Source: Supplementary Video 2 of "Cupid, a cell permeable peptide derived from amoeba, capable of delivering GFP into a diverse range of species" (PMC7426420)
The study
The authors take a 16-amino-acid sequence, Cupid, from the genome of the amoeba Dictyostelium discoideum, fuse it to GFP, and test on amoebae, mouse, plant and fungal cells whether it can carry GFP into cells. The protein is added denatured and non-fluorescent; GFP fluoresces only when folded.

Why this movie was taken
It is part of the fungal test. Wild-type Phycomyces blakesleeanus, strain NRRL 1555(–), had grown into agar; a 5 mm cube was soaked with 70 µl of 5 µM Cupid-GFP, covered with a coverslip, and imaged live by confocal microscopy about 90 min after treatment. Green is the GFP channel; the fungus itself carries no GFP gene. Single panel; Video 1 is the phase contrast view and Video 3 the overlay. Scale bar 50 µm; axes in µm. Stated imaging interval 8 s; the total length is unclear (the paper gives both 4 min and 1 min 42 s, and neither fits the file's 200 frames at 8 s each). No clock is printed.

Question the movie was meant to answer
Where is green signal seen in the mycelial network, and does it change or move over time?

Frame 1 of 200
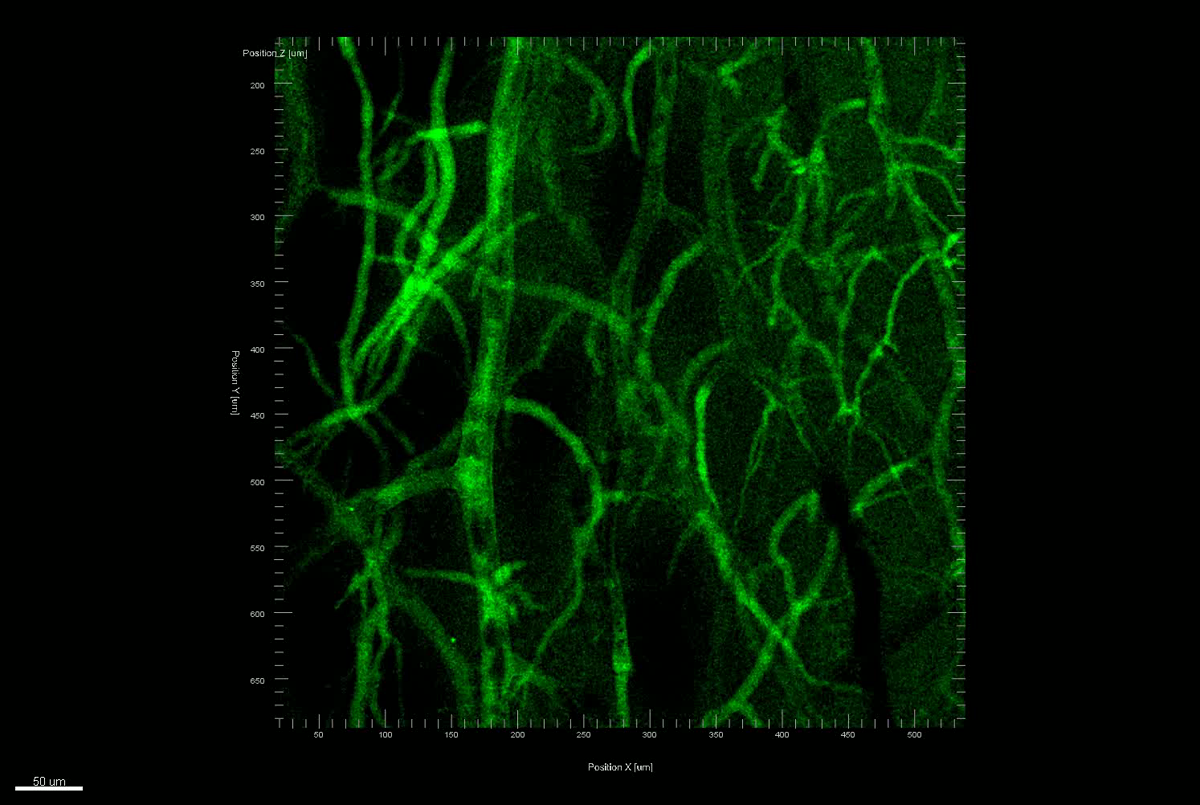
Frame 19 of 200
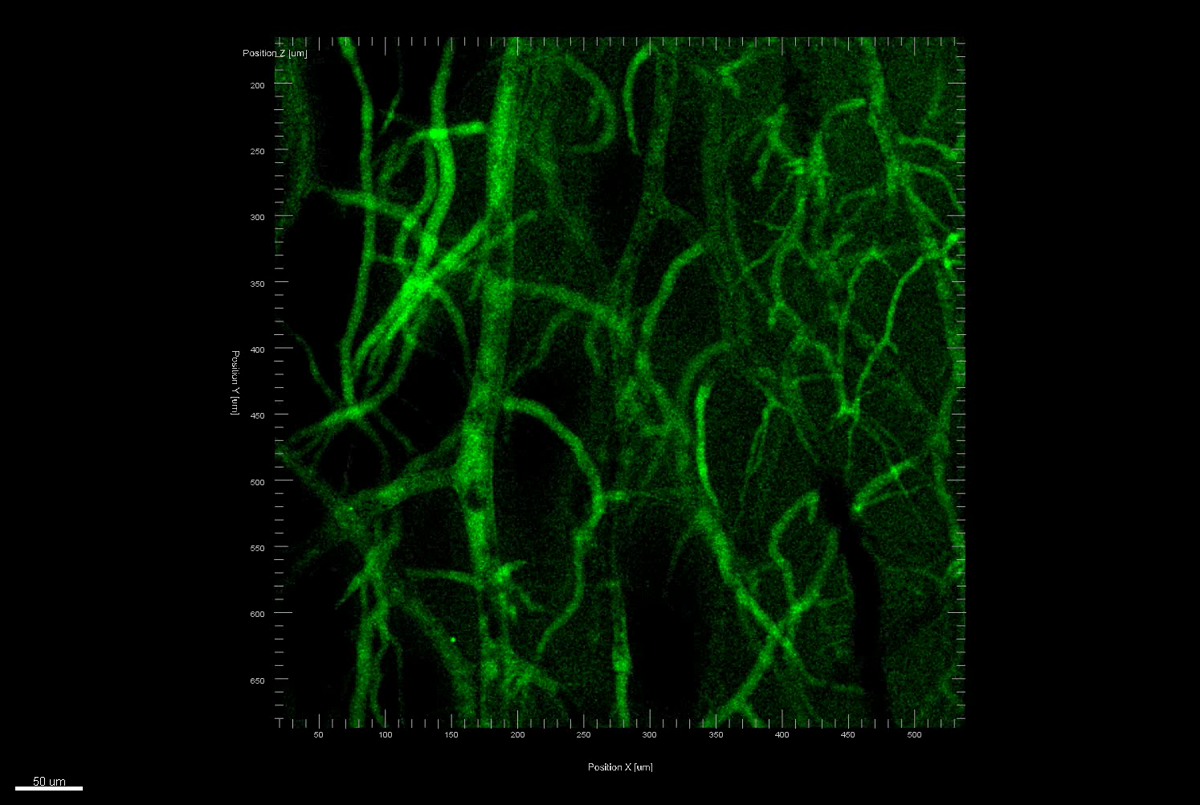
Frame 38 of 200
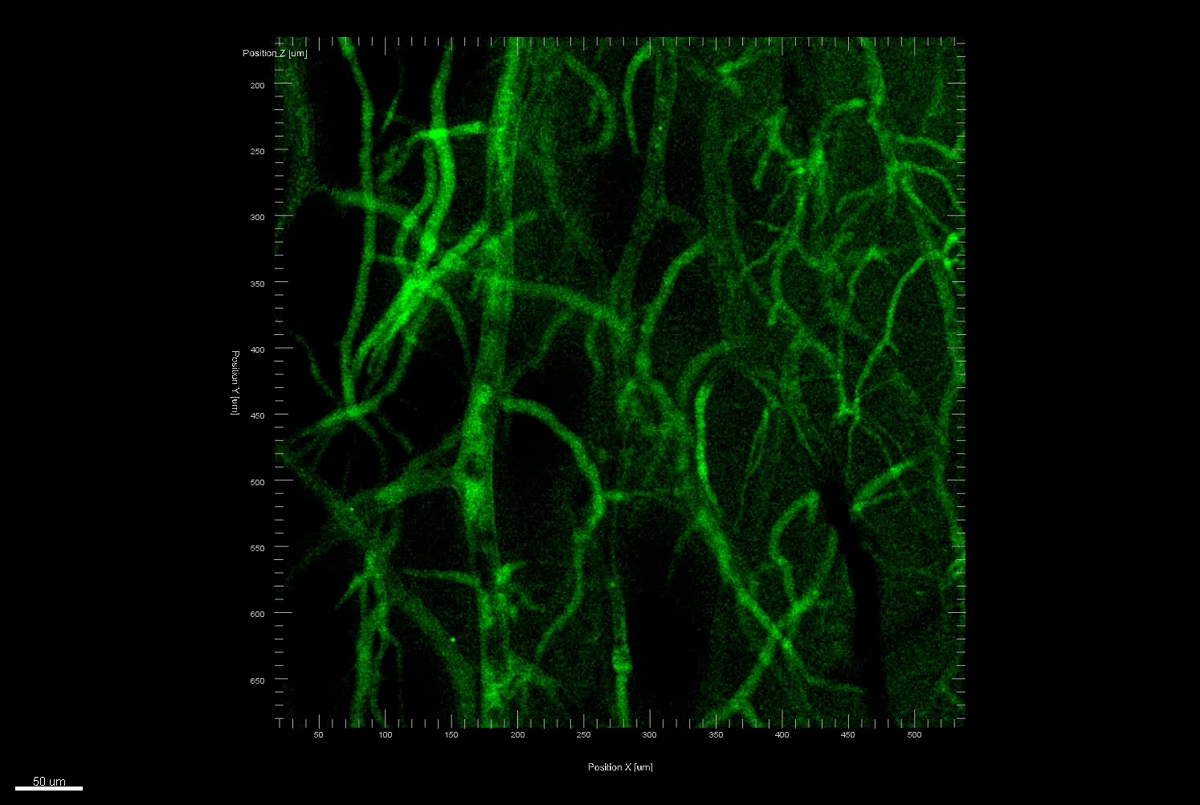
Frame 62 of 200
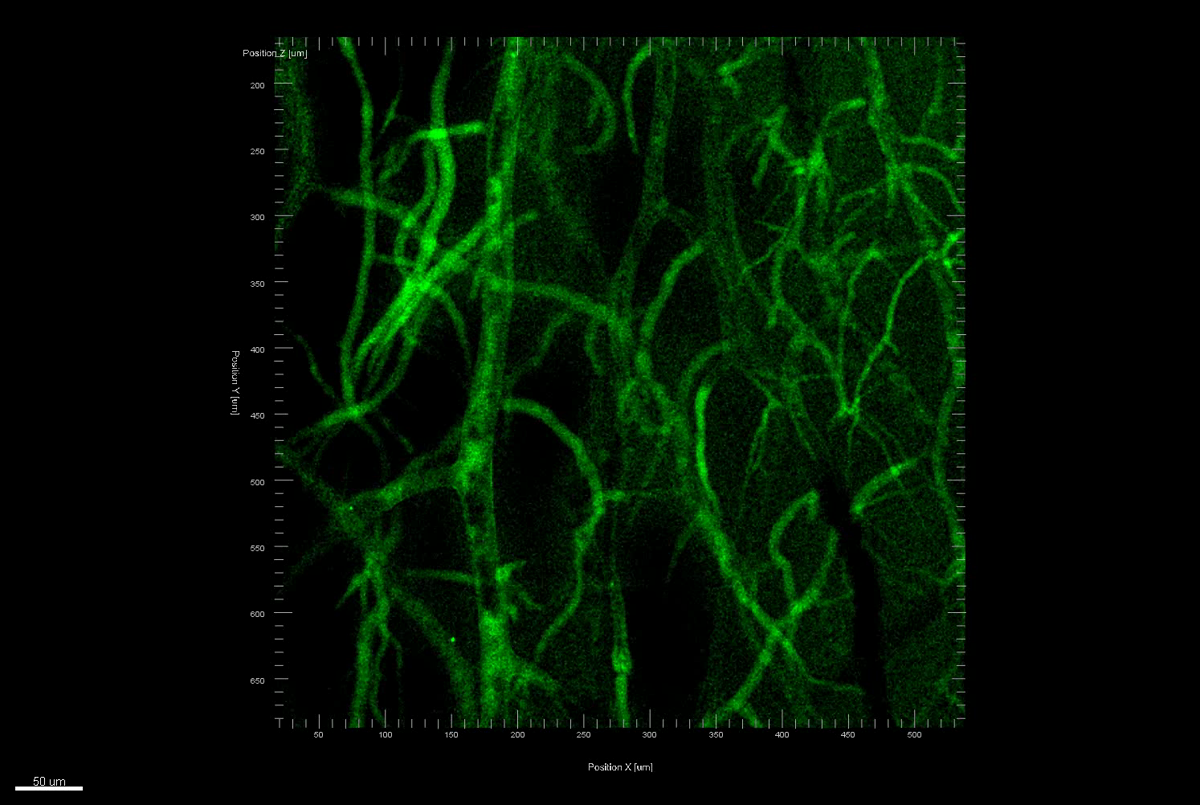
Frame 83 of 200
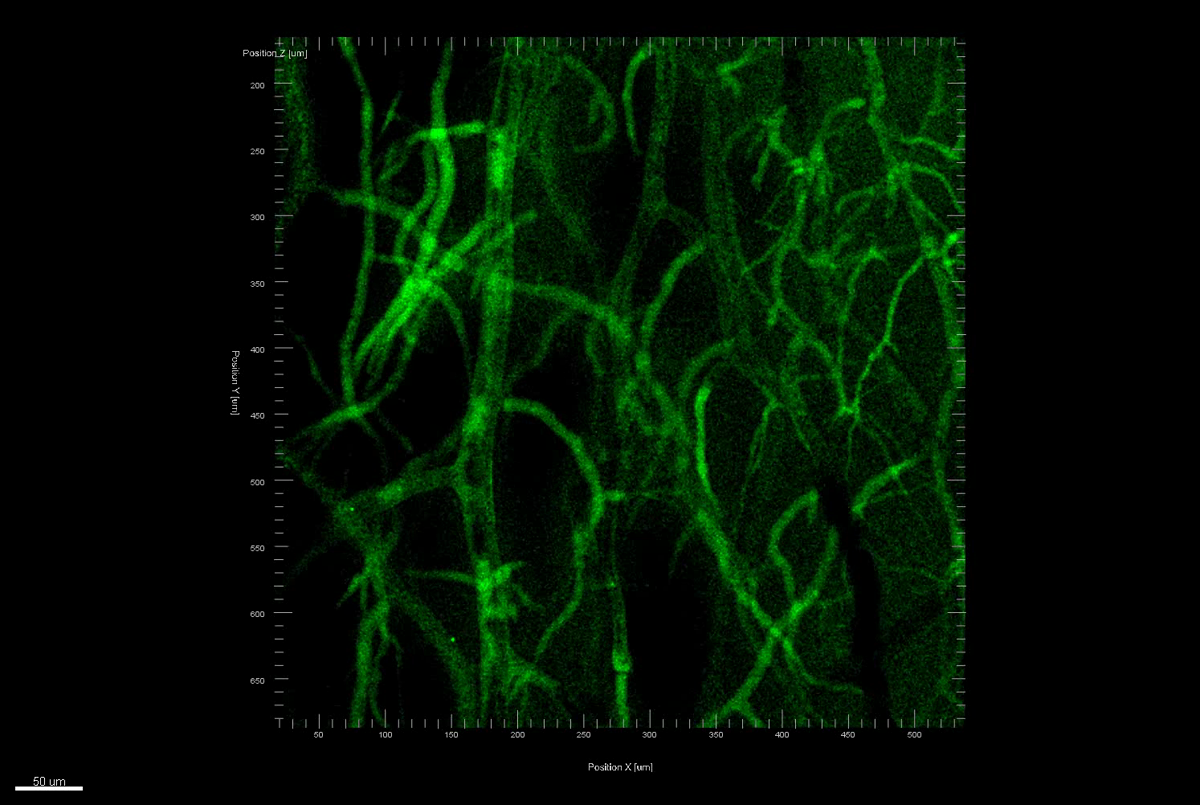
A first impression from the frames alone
Flow runs fast, slow, then fast again along one tube without a visible outlet. The notes measure about 2 µm per frame in the lower and upper trunk and about 1 at the junction, with little change over time. Established knowledge: incompressible fluid in a closed tube must keep the same volume flux, so halving the speed needs double the cross-section, a loss into a side branch, or fluid slipping past the tracked bodies. The joining branch shows no gain of signal and the trunk does not obviously double in width. Inference: the bodies may be slowed by drag or tethering while fluid slips past along the margins, the trunk may be deeper there, or non-fluorescent volume may be exchanged with the branch. The slow site also packs separate granular bodies into one column, like a traffic jam.

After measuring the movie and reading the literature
Fungal stream slows where its lane widens
In one large fungal tube the internal stream drops to about half speed at a side branch and speeds up again, and its moving lane is wider there, which probably explains most of the slowing without any hidden outlet.

One thing must come first: nobody can measure the depth of this stream from a single plane, so conservation of volume is inferred here, not shown. Everything below concerns one trunk in one specimen.

The trunk carries dark granular slugs separated by clear cytosol that is bright in GFP; GFP and phase agree frame for frame (r = 0.90). The reader's fast-slow-fast pattern is real: 2.70 px/frame below, 1.46 at the side branch, 2.50 above and 2.61 in the upper trunk, matched by phase and present at the junction in 4 of 4 time quarters. Time per frame is unclear, so speed per second is not given.

The reader was also right that the tube does not double: its walls go from about 29 px to 33 and then 27. What was missed is that the moving lane widens more than the wall. In GFP it goes from 14.6 to 19.5 px, then 12.3 and 10.4. If the lane is round its area rises 1.79-fold (95% 1.29-2.20) while speed falls 1.85-fold; in phase the rise is about 1.4-1.5 and its interval includes no change. The same material, followed into the junction, is wider in 14 of 18 cases in each channel, against about half in a constant-speed stretch. Two of two slugs tracked through shortened and widened, one strongly, one slightly. A smaller dip near another branch shows about 20% widening.

Several results count against a complete account. Just below the junction the stream is already slower without widening; speed and width correlate weakly row by row; above the junction the lane narrows more than speed rises; one slug widened at constant speed. I put continuity at about 70% as main cause.

The reader's alternatives are weaker. The joining branch only creeps, 0.05 px/frame. The fluorescent gaps slow with the slugs, and the left margin is slower than the core, so slip is not seen. But traffic in the opposite direction runs along the right margin, so this is a shared tube, and a changing share between the two streams may contribute. That is untested, as is why the lane widens.

The paper reports rapid two-way bulk flow in hyphal trunks, without a speed profile or widths in the passages, Fig. 5 or the supplement. Two-way flow consistent with incompressibility is published for mycorrhizal fungi (PMC11882455). What is left is a local Phycomyces example of a known principle.

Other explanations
1. Bodies tethered or dragged while fluid slips past (about 7%). Against: fluorescent gaps slow equally; lanes -8 to +8 px move at 1.3-1.5 px/frame at the junction; left margin slower, about 0.9. Slip out of plane is untested.
2. Loss into the joining branch and return above (about 3%). Against: 0.05 px/frame creep and speed recovery. Other small branches were not tested.
3. Exchange or changing share of the tube with the counter-moving layer (about 40% as a contributor, 15% as main cause). For: opposite traffic shares the tube; at +6..8 px it runs 4.0 px/frame at the junction, not slower, against 2.4-2.8 lower down; apparent upward flux falls upward. Against: at +10..12 px it is 2.2-2.6 there, no clear rise; lane depth unknown.
4. Tilt or focus change (about 5%). Against: slugs widen as they shorten.
5. Tracking or splice artefact (under 2%). Against: two channels, 4 of 4 quarters.

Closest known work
Nearest, PMC11882455 (opened, passages): about 100,000 bidirectional flow trajectories in arbuscular mycorrhizal networks, statistics consistent with incompressible flow (Extended Data Fig. 7e-g as cited in its text; figure not opened), hyphal width related to flux. Same: two-way streaming in open tubes, continuity. Left as new: one Phycomyces trunk in which speed, lane width and slug shape are read along one junction.
PMC6775453 (opened, passages): oomycete nuclei carried by bulk flow, shape changing on acceleration and deceleration near branch points. Differs: single nuclei, partly active movement.
PMC12712441 (opened, passages): review of AM fungal streaming; no lane-width test in the passages read.
PMC2694278 (opened): Neurospora streaming and septal plugs; no width-speed test.
No Phycomyces streaming measurement in the results of two searches; the search covers open papers only.

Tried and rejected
Automatic wall detection locked onto lane edges and crossing hyphae; walls then read from mean profiles. Row-by-row flux constancy failed. Four other hyphae kymographed gave no clean width-speed test, so 0 repeats in other hyphae. Slug tracking: 16 tracks, only 2 through the junction. A check was a script error. At threshold 0.7 phase width is wider at y520-540 than at the junction. Long-range GFP following had too few cases (4 of 5; 2 of 3).

